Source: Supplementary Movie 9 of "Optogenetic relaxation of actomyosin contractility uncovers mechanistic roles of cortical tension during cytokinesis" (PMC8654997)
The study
The authors built OptoMYPT, a light-controlled tool. A PP1c-binding piece of MYPT1 (MYPT169), fused to SspB-mScarlet-I, is designed to bind a plasma-membrane anchor (Stargazin-mEGFP-iLID) under blue light, bringing the phosphatase PP1c there to act on myosin light chains. They use it to study cell mechanics, including cytokinesis.

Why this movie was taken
To compare dividing MDCK cells with and without the tool activated at the poles. Three panels, one cell each; grey is mScarlet-I. Left, Control-pole: SspB-mScarlet-I without MYPT169, blue light at both poles. Middle, OptoMYPT-dark: SspB-mScarlet-I-MYPT169, no blue light. Right, OptoMYPT-pole: SspB-mScarlet-I-MYPT169, blue light at both poles. All express the anchor, which is not displayed separately. Illumination began just after chromosome segregation onset and was repeated every 3.11 s; confocal images every 15.54 s. Each panel has its own clock (min:s); the final readings differ, so a panel whose clock has stopped is a held image. Scale bar 10 µm.

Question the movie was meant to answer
Does activating OptoMYPT at both poles change cell shape, surface behaviour or furrow ingression during division, compared with the two controls?

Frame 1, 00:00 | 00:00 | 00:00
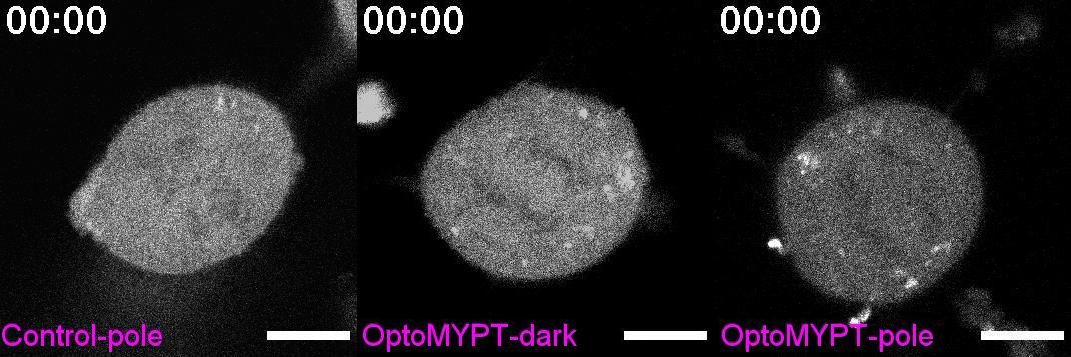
Each MDCK cell is entering anaphase, still largely rounded by mitosis and with no cleavage furrow. Beneath its membrane lies an actin cortex tensed by myosin II. In animal cells generally, the anaphase spindle concentrates RhoA activity at the equator, where phosphorylated myosin light chains power the contractile ring. The polar cortex also pulls, resisting the ring and containing cytoplasmic pressure, so furrowing depends on the balance between the two.

OptoMYPT is meant to tip that balance by bringing PP1c to the polar membrane to dephosphorylate myosin. Weaker poles might let the furrow close faster, or let the poles expand or bleb. The Control-pole cell tests for effects of light and SspB recruitment alone, the dark cell for effects of the unactivated construct.

At time zero, mScarlet-I fills the cytoplasm in all three cells without a clear membrane rim, so recruitment is not yet evident. Faint dimmer patches, clearest in the dark cell, are probably separating chromosomes that exclude the probe; bright puncta may be vesicles or aggregates. The OptoMYPT-pole cell is nearly circular (long-to-short axis about 1.05), the dark cell slightly oval (1.2) and the control clearly oval (about 1.4), with a small surface bulge at each end. A single image cannot show whether these bulges are blebs or attachments left from rounding. Later shapes must be judged against these different starting points.

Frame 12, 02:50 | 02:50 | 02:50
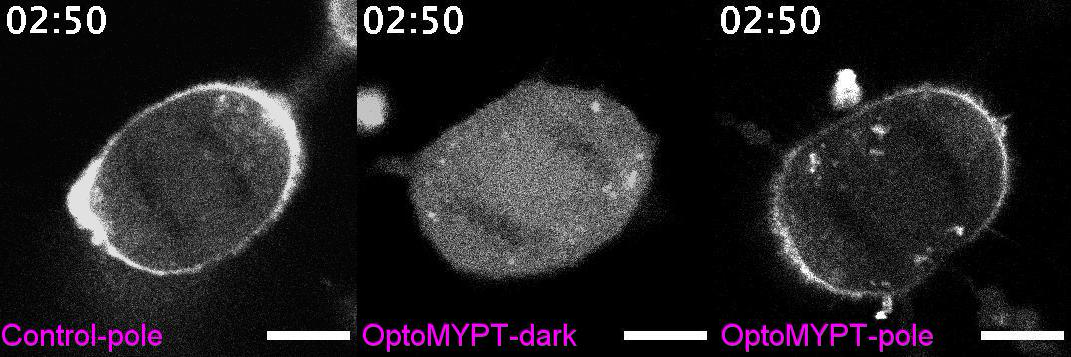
Blue light has moved the probe to the membrane in both illuminated cells. Recruitment is well under way by 00:15, and by 00:31 mScarlet-I outlines the cortex, most strongly at the poles, with cytoplasmic signal down by about 60% in each cell. Light unfolds the iLID anchor's helix, exposing the peptide that SspB binds. The unlit cell stays cytoplasmic. Control recruitment is about as complete as OptoMYPT's, so any difference in behaviour is not simply due to a weaker light response.

Binding is not held steadily, though. At 02:19 in the OptoMYPT cell and 02:35 in the control, the cytoplasm brightens roughly 1.5-fold and 2-fold and the rim fades, then both are nearly restored at the next image. SspB probably leaves iLID during a brief lapse in illumination, so any phosphatase action may be interrupted too.

All three cells progress through anaphase, as paired probe-excluding bands move apart. The OptoMYPT-pole cell changes shape most, stretching by roughly a fifth along the spindle axis while its equatorial sides flatten. Small blebs come and go at one pole, one already at 00:15 and a clear round one at 00:46. PP1c-driven loss of polar myosin activity could let pressure push the poles outward, but normal anaphase elongation contributes too: the dark cell lengthens by about a tenth. The already oval control barely changes. None has a deep furrow yet.

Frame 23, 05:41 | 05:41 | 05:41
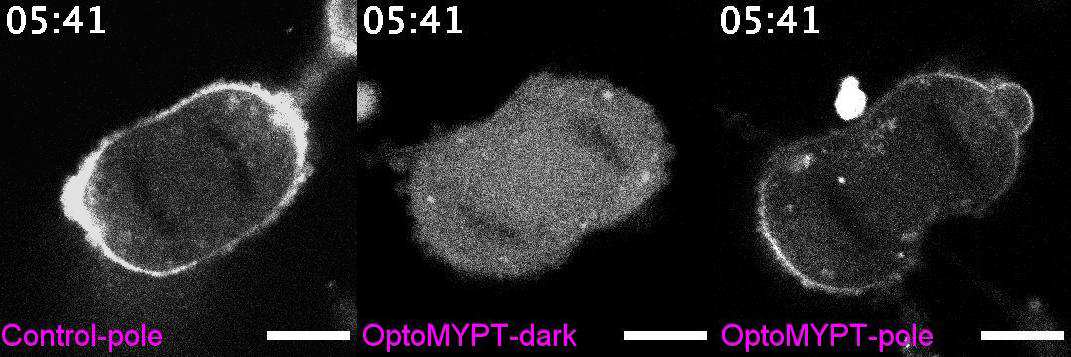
The OptoMYPT-pole cell is now cleaving. One equatorial flank turns concave by about 03:22, both by about 04:08, and they narrow to a clear waist by 05:41, more deeply on one side. The dark cell follows, with indentation starting on one flank around 04:08 to 04:39, while the control has only flattened flanks. All three keep their probe-excluding chromosome bands well separated, so the control's lag is not a failure of anaphase.

One OptoMYPT pole also blebs repeatedly: a bulge at 03:37 to 03:53 is gone by 04:08, another at 04:24 to 04:39 is smoothed out by 05:10, and a larger round one stands out at 05:41. Pressure raised by the closing ring probably escapes where PP1c has weakened the cortex or its membrane attachment. Quick recovery suggests that the cortex can still rebuild and probably contract. The opposite pole carries at least as much probe without such blebs, so recruitment alone doesn't set the site.

Both illuminated cells briefly release the probe again at 05:26, when the rim fades and the cytoplasm brightens, and recapture it by 05:41. Furrowing continues through this lapse.

Earlier furrowing fits lower polar resistance, but the gap between the two controls shows how much single cells vary.

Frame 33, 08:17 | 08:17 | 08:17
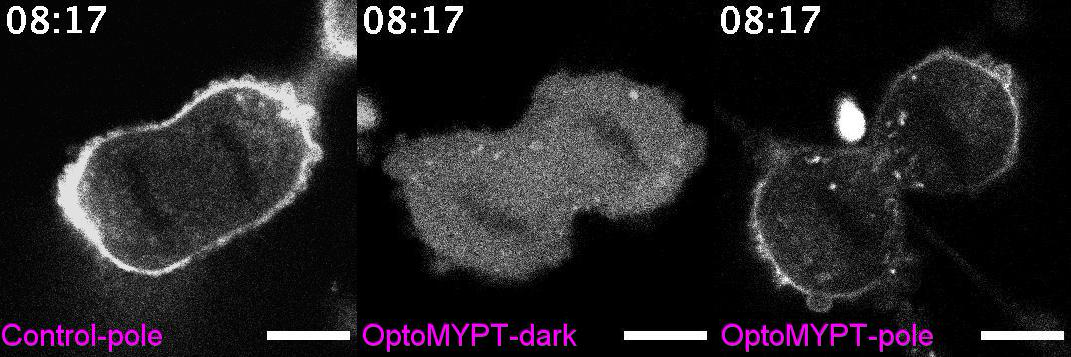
The OptoMYPT-pole cell drives its furrow nearly closed: the waist tightens steadily from 05:41, leaving a narrow neck between two rounded daughters by 08:17. The dark cell reaches a clear two-sided waist, deeper on one side, while the control has only begun to indent, mainly on one flank. mScarlet-I stays strongest on the OptoMYPT cell's polar membrane and faint along its furrow, so PP1c recruitment probably leaves ring myosin largely able to contract against softer poles.

Blebbing now involves both OptoMYPT poles, so the pole described earlier as quiet was only delayed. The large bleb broadens into a shoulder by 06:12 and is gone by 06:28; others appear at the opposite pole from 06:44, and a broad bulge on the first daughter at 07:30 has shrunk away by 08:17. Pressure seems to keep finding new weak spots that the cortex then repairs. The OptoMYPT rim also fades briefly at 07:30, another short loss of probe from the membrane. The controls make mostly smaller protrusions. Puncta collect near the OptoMYPT neck, possibly vesicles, though narrowing alone could crowd them.

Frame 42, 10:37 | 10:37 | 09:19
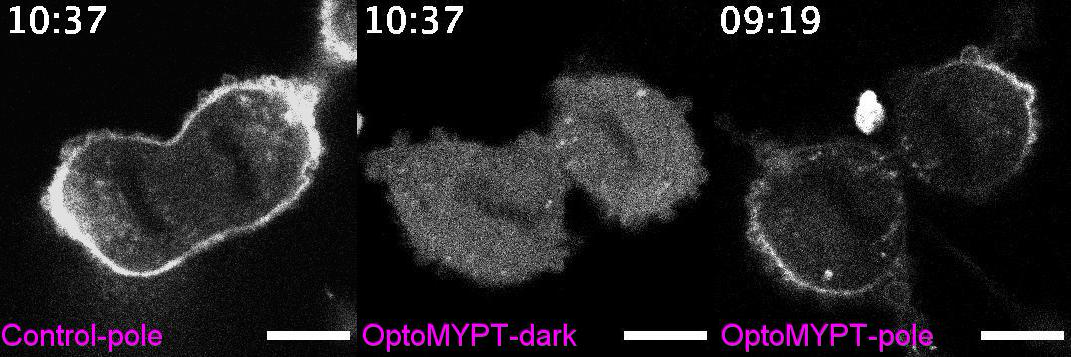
The OptoMYPT-pole cell has essentially finished ingression: by 09:19, its last recorded image, two round daughters meet at a very narrow junction. The panel is held after that, so its stillness isn't arrest, and abscission isn't shown. Small polar blebs keep changing until then, including a round one at 09:03 and another at a different site by 09:19, so the poles stay locally unstable through closure.

The dark cell continues to constrict, and by 10:37 its neck resembles the OptoMYPT cell's at 08:17, a lag of roughly two minutes. The control cell deepens mainly one flank while the other barely bends, so its ring is probably closing asymmetrically; about 14 µm of bridge remains. Its probe leaves the membrane briefly at 08:32 and returns.

As its furrow narrows, the dark cell also becomes studded with small protrusions around both daughters. Ring-driven pressure could thus promote blebbing without PP1c recruitment, and OptoMYPT more likely alters bleb size or location. Puncta near the dark cell's neck suggest that their clustering doesn't need light-driven recruitment, although this cell carries the same MYPT169 probe.

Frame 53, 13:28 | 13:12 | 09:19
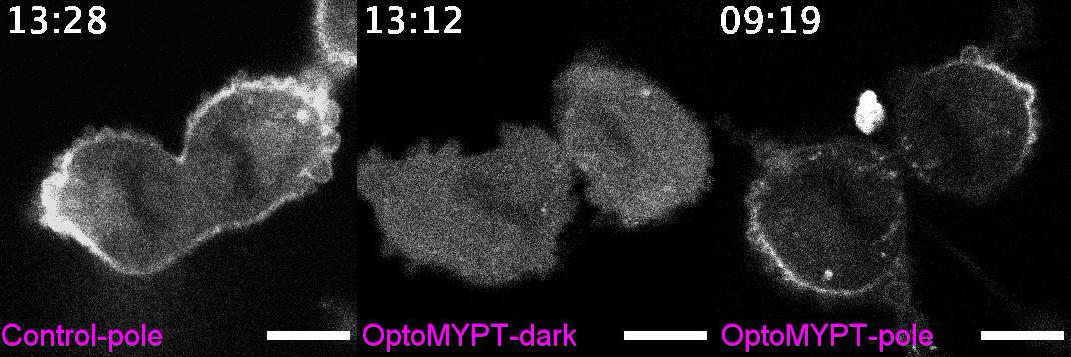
The control cell's ring is still closing, almost entirely from one side. Its deeper flank sharpens from a broad saddle into a cleft while the other bends only slightly, narrowing the bridge by roughly 3 µm to about 10.6 µm at 13:28. The dark cell's neck has become a very narrow junction by 13:12, its last image. Both cells thus trail the OptoMYPT-pole cell, which reached that stage by 09:19, though the controls still differ greatly from each other.

The control cell now blebs strongly at both poles. Two large round blebs appear at the pole next to its neighbour by 12:41, are swollen at 12:57, then shrink or are replaced by 13:28. Large polar blebs therefore need no PP1c recruitment.

The control's membrane signal drops and its cytoplasm brightens at 10:52 and again at 13:28. These are the latest in a series of brief releases spaced two to three minutes apart since 02:35. The near-regular spacing points to short gaps in illumination that let SspB leave iLID, rather than to a change in the cell.

The dark cell's daughters lose roundness and one extends outward, perhaps starting to respread. Their chromosome shadows fade, through decondensation or a focus shift.

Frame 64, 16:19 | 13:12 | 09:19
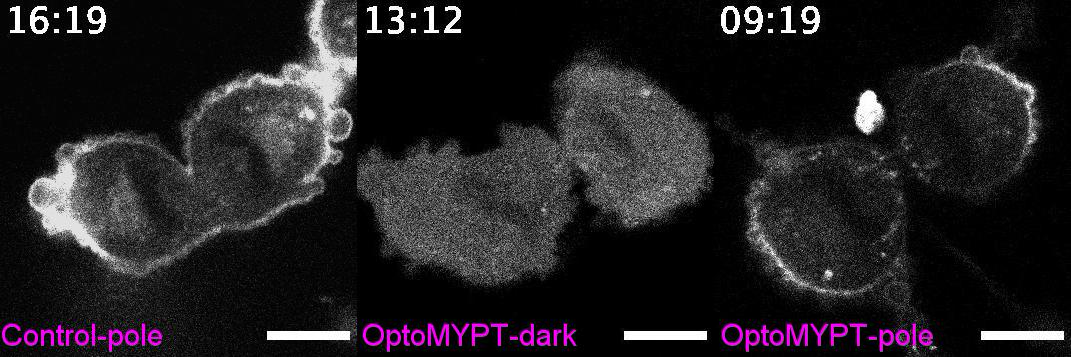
The control cell's contents begin to shift between its daughters, a first clear swing of cytokinetic shape oscillation. Between 14:14 and 16:03 both chromosome masses move together by nearly 2 µm toward the neighbour, keeping their spacing. The far daughter's section shrinks by about 10% by 15:47 while the neighbour-side daughter's grows by a similar amount. Cytoplasm is therefore probably being squeezed through the open bridge, as would follow if the far pole contracts more strongly than the other. The ring advances little meanwhile: the bridge narrows only from about 10.6 to 10 µm. The other two panels are held images and add nothing new.

The control poles bleb vigorously. At the far pole a round bleb stands out at 14:14 and 14:30, shrinks at 14:45 and is nearly gone by 15:01; another is full by 16:03. The other pole carries a changing row of blebs. Expansion and retraction within about a minute suggest that pressure lifts membrane off the cortex, after which actin and myosin probably rebuild and pull it back.

The rim recovers from the 13:28 release within about 30 s, fades again at 15:47 and recovers by 16:19. SspB thus rebinds iLID each time, so illumination has not stopped.

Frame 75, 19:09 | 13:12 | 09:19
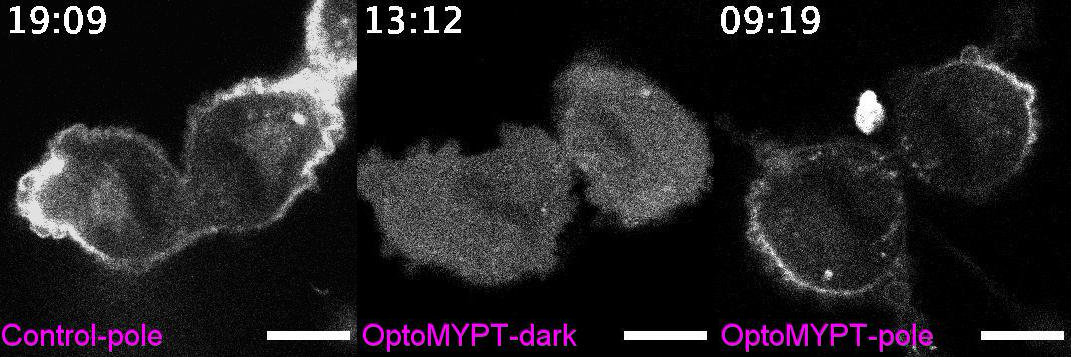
The control cell's shape swings back, filling the far daughter at the other's expense. From 16:19 to 18:07 both chromosome masses move 2.5 to 3 µm away from the neighbour. The far daughter's section grows by about 10% while the neighbour-side daughter's shrinks by a similar fraction. Cytoplasm is probably driven through the bridge by a stronger neighbour-side cortex into a yielding far pole. By 19:09 the masses have started to return. Because this probe lacks MYPT169, polar yielding can occur without PP1c recruitment. In other cells, astral microtubules lower polar cortical actin, permitting blebs that equalise pressure [PMC8065111].

The far pole gives way as whole cortex, not only as small blebs. Its round bleb has flattened by 16:50, another stands out at 17:21, and by 17:36 the pole is a cytoplasm-filled cone. This breaks into a cluster of blebs by 18:07 and a blunt, bleb-lined dome by 19:09.

The ring gains more than in the previous interval: the bridge narrows from about 10 to 8 µm while the far pole is expanded. Relief of pressure could help, but the coincidence doesn't show cause.

Membrane probe dips again at 18:38 and recovers by 19:09, another brief loss of iLID binding. The other panels are held.

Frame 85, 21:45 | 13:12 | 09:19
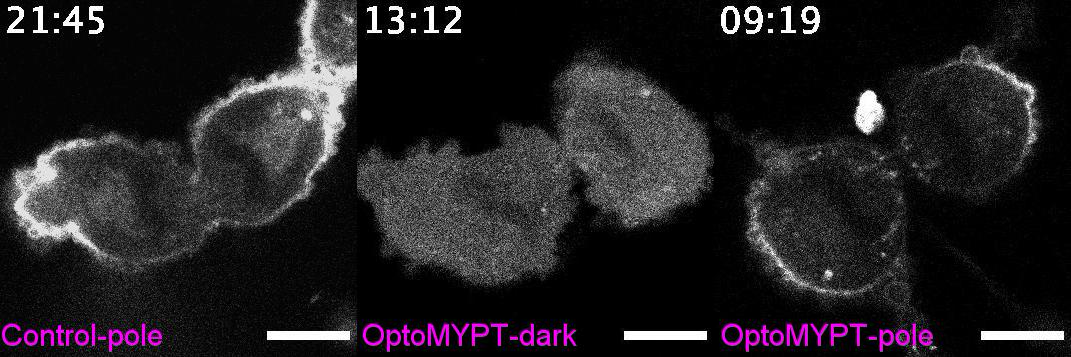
The control cell swings through another cycle, emptying the far daughter and then refilling it. From 19:09 to 20:27 the bleb-lined dome shortens into a thick, probe-rich band, the far daughter's section shrinks, and both chromosome masses move toward the neighbour. They peak at 20:27, about 4.4 minutes after the previous peak at 16:03, then turn back by about 1 µm by 21:45. The far pole's cortex is therefore contractile, and the two daughters probably take turns at contracting and yielding across the open bridge.

Because SspB is tethered to a membrane anchor, the band is probably crumpled membrane gathered over a contracting cortex. A round bleb then bursts from it by 20:58, becomes elongated with an open neck by 21:14, and by 21:45 has widened into a cytoplasm-filled lobe with smaller blebs around it. The folded membrane may supply area for such rapid expansion. Smaller blebs also spread along the flank toward the furrow around 21:00.

The ring nearly stalls: the shallower flank bends inward more sharply, but the bridge stays close to 8 µm throughout. An open bridge lets cytoplasm keep moving between the daughters, though one cell cannot show whether oscillation hinders the ring. The probe releases briefly once more at 21:29. The other two panels are held.

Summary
Cytokinesis sets an equatorial actomyosin ring against polar cortical tension and cytoplasmic pressure. At 00:00 all three cells are rounded, unfurrowed and in early anaphase, with mScarlet-I in the cytoplasm. Blue light moves SspB onto iLID at the membrane by 00:31 in both illuminated cells, mostly at the poles, while the dark cell stays cytoplasmic. Recruitment lapses briefly every two to three minutes, probably through gaps in illumination, and recovers within about half a minute. The OptoMYPT-pole cell elongates by 02:50, has a clear waist by 05:41, and reaches a very narrow junction by 09:19, where its record ends. Polar blebs swell and retract throughout. The dark cell reaches a similar stage about four minutes later, by 13:12, with many small protrusions. The control cell, despite strong recruitment, furrows mainly from one flank and still has a bridge about 8 µm wide at 21:45. Large blebs form at its poles from about 12:41. From about 14:14 it oscillates: its daughters swell and shrink in turn and both chromosome masses shift together by 2 to 3 µm, peaking toward the neighbour at 16:03 and 20:27. Abscission is not seen in any cell.

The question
The movie answers partly. The OptoMYPT-pole cell ingresses fastest: at 05:41 it has the clearest waist, and at 09:19 it is nearly closed, whereas the 10:37 frames show the dark cell with an open neck and the control with a one-sided furrow. This order fits PP1c softening the poles so that they resist the ring less. Its early elongation fits too, but it started rounder. The dark cell is also much faster than the control, so MYPT169 may act somewhat without light, or this control may be unusually slow; the gain from light is best judged against the dark cell. Surface behaviour gives no clear answer, because the control makes equally large or larger blebs from 12:41 to 21:45, and its oscillation begins after the other records end. With one cell per condition, cell variability or a light effect in the control could contribute. Neither tension nor myosin phosphorylation is measured.

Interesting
1. The control ring closes mostly from one flank (10:37 to 21:45). Uneven ring activity or adhesion could cause this, perhaps including contact with a neighbour at one pole. The asymmetry is clear; its cause is a guess. Imaging myosin and RhoA in isolated and contacting cells, in three dimensions, would test it.

2. The control cell oscillates with a period of about 4.4 minutes, seen over little more than one cycle. Its far pole expands into a cone by 17:36, collapses into a probe-rich band by 20:27, and yields again by 21:45, while the other daughter changes oppositely. Alternating polar contraction could pump cytoplasm through the open bridge, with folded membrane as an area reserve. The motion is clear; the mechanism is a guess. Myosin and actin co-imaging, or laser ablation of one pole, would test it; light-dose series would check for photodamage.

3. The control's cytoplasm shows a brighter patch on the pole-facing side of each chromosome mass (clear at 16:19). Anchor on recycling endosomes or Golgi membranes near the centrosomes could recruit SspB there, off the intended target. Confidence is low to moderate. Imaging anchor mEGFP with Rab11, Golgi and centrosome markers would test it.

